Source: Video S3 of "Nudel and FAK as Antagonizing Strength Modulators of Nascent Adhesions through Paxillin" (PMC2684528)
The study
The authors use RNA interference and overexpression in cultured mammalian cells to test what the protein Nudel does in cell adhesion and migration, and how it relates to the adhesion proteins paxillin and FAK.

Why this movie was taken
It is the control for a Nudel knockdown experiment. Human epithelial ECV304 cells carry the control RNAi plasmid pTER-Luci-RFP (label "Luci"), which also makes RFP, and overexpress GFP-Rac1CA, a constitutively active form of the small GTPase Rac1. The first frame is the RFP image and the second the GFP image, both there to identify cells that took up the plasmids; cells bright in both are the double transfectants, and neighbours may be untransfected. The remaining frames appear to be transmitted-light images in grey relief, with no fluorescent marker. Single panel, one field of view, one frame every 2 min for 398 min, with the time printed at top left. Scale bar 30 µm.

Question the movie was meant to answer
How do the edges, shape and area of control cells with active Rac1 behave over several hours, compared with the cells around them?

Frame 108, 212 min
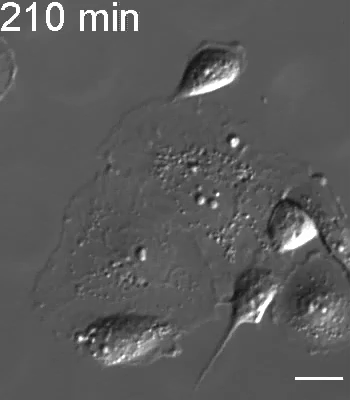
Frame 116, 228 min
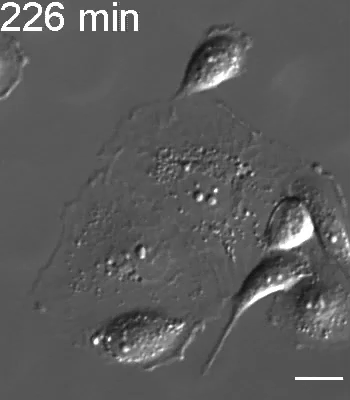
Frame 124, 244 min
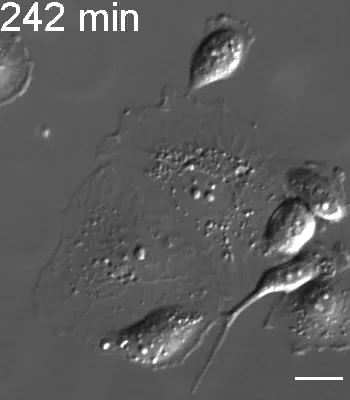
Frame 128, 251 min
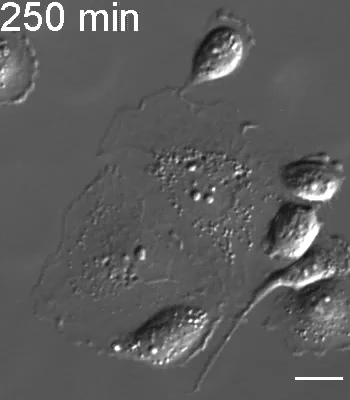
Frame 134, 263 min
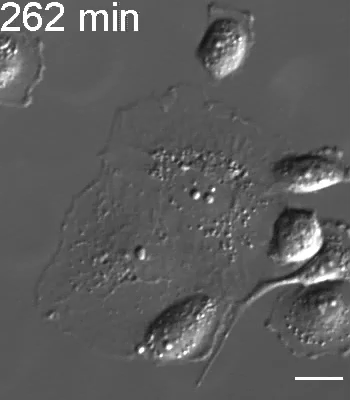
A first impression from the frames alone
A compact neighbour slides inside the pair's outline, flattens, and wedges along the line of the Rac1CA-enriched contact. Seen: the corner cell is steep while it skirts the lower cell. By about clock 316 it lies largely inside the pair's joint outline, and the lower cell's margin stays spread where it passed. It then flattens over 340-398 min into a thin granular wedge. The wedge's tip continues into a faint line toward the notch, on roughly the diagonal of the GFP contact line in frame 2. It has no evident GFP-Rac1CA, yet it takes on the pair's low relief only there. Inference: it may be crawling beneath or over the thin sheets, or inserting into the junction, so flattening could come from confinement or contact rather than its own Rac1. The contact may have moved since frame 2, so the alignment is approximate.

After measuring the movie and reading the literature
Neighbour cell wedges between two spread Rac1 cells
In one event, a small apparently untransfected cell moved in between two very flat Rac1-activated cells along their old contact line as their nuclei moved apart, and its apparent flattening can be explained by how this kind of microscopy shows a cell that turns and lengthens.

This is one event, and three things cannot be tested: which cell lies on top, where the junction was after the opening frames, and whether Rac1CA matters, since no movie has a matched pair without it.

The movie shows two very flat cells with active Rac1 and several compact neighbours. One neighbour, with no detectable GFP or RFP, glides along the lower flat cell's border, reaches the notch where the pair meet and enters it, ending as a long granular wedge. The wedge is tilted 40-47 deg; the GFP-Rac1CA contact traced by eye in frame 2 runs at about 41 deg and falls on its lower-left edge. The cell is not enclosed: its rear stays at the free margin, in an open cleft. Of two neighbours seen at this notch, one entered and one left.

Over, under or between? The two nuclei moved apart by about 30 px (19 um) during entry, at 0.304 px/min. No earlier window of equal length exceeds 0.113, although only two such windows are independent; in half-length windows entry gives 0.25-0.36 against an earlier maximum of 0.215. Upper-cell granules no longer occupy the invaded area. This favours the cell lying between the two, but the upper nucleus was already moving away beforehand, so whether the neighbour pushed or followed is open, and partial overlap is possible.

The flattening is not established. DIC shows slope along one axis, here 48 deg, with five granule subsets at 42-50 deg. The cell's long axis swung from about 125 deg to nearly that direction, and its length along it doubled. The same height over twice the length gives half the relief, and relief did fall from about 99 to 55. Integrated along the shear, the height proxy is 922 in frame 152 and 1027 in frame 201, against 120-308 on flat sheet and empty-site positions and 0 on substrate. The late/early ratio is 1.05-1.14 for shear of 40-50 deg, but 0.78 at 60 deg and 0.66 at 65 deg, and closure errors are large, so mild flattening is not excluded.

Nothing shows that Rac1CA matters: a loose analogue occurs among GFP-negative cells in Video S6, and the other four movies have nothing comparable.

The paper does not report the event: its figure of this movie stops at 4 min, and its fixed Rac1CA cells show no third cell between a pair. The nearest known case is uveal melanoma cells inserting at endothelial junctions. What is left is one lateral insertion between two Rac1CA cells.

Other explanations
1) Crawling under or over one thin sheet. For: diffuse upper-right flank, granules intermix there, no free lamella edge seen as the lower sheet fills in behind. Against: nuclei part and upper-cell granules leave. About 30%; partial overlap may coexist with insertion. No test available.
2) True flattening by confinement or contact. For: relief reduced; proxy ratio 0.78-0.66 at 60-65 deg shear. Against: five granule subsets put shear at 42-50 deg, where the ratio is above 1 or close to it. About 20%.
3) The pair parts on its own and the neighbour fills the cleft. For: upper nucleus already moved 9.2 px in frames 100-150; distance grew from 69 to 94 px before entry. Against: rate at entry exceeds every earlier window of equal length, but that is timing, not cause. About 40% as the direction of cause; compatible with in-plane position.
4) Focus or contrast drift. The round neighbour's proxy stays high, 1555 (frame 152) and 1607 (201). Under 5%.
5) The Rac1CA-enriched contact specifically guides or admits the cell. One entry, one earlier cell that left, and a GFP-negative analogue without Rac1CA in S6. About 8%.

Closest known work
PMC4266671 (opened at passages), nearest: uveal melanoma cells insert exclusively at endothelial cell-cell junctions, the opening grows to the size of the cell, and they flatten; filmed by DIC. Same: a motile cell enters at the line between two flat cells, which part. Left as new: lateral entry from a free edge, same cell line, between two Rac1CA cells, one event.
PMC10605101 (opened at passages): melanoma cells intercalate exclusively through brain endothelial junctions, more so when junctions are compromised. Same route; different cells, no Rac1 manipulation.
PMC2745413 (abstract opening only): active Rac1(V12) contributes to inhibition of E-cadherin adhesion in pancreatic carcinoma cells; suggests weak contacts, no neighbour insertion in the part seen.
PMC6589087 (abstract opening only): heterotypic contact inhibition of locomotion; the outcome is repulsion.
PMC10097662 (abstract opening only): conventional DIC has anisotropic contrast because its shear is rectilinear; basis of the flattening caveat.

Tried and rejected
- Drop in relief read as flattening: rejected as unsafe once cell axis was compared with shear axis.
- Regularised 2-D DIC inversion at an assumed 60 deg: mean height fell (139-273 before, 78-94 late), but it is streaked and damps long shapes; replaced by line integrals at the measured angle.
- Shear from a floating bead (24 deg, n = 2) or the bright round cell (inconsistent): replaced by granule averages.
- Two sheet controls (upper-right frame 201 = 977; wedge site frame 120 = 868) ran over or next to other cell bodies; discarded as flat controls on position after the values were seen.
- Automatic GFP ridge tracing: noisy in mid-line, so the contact was traced by eye.
- Whole-frame phase correlation follows moving cells and is no drift estimate; landmark distances used instead.
- Insertion as proven cause of the nuclei parting: rejected, timing only.

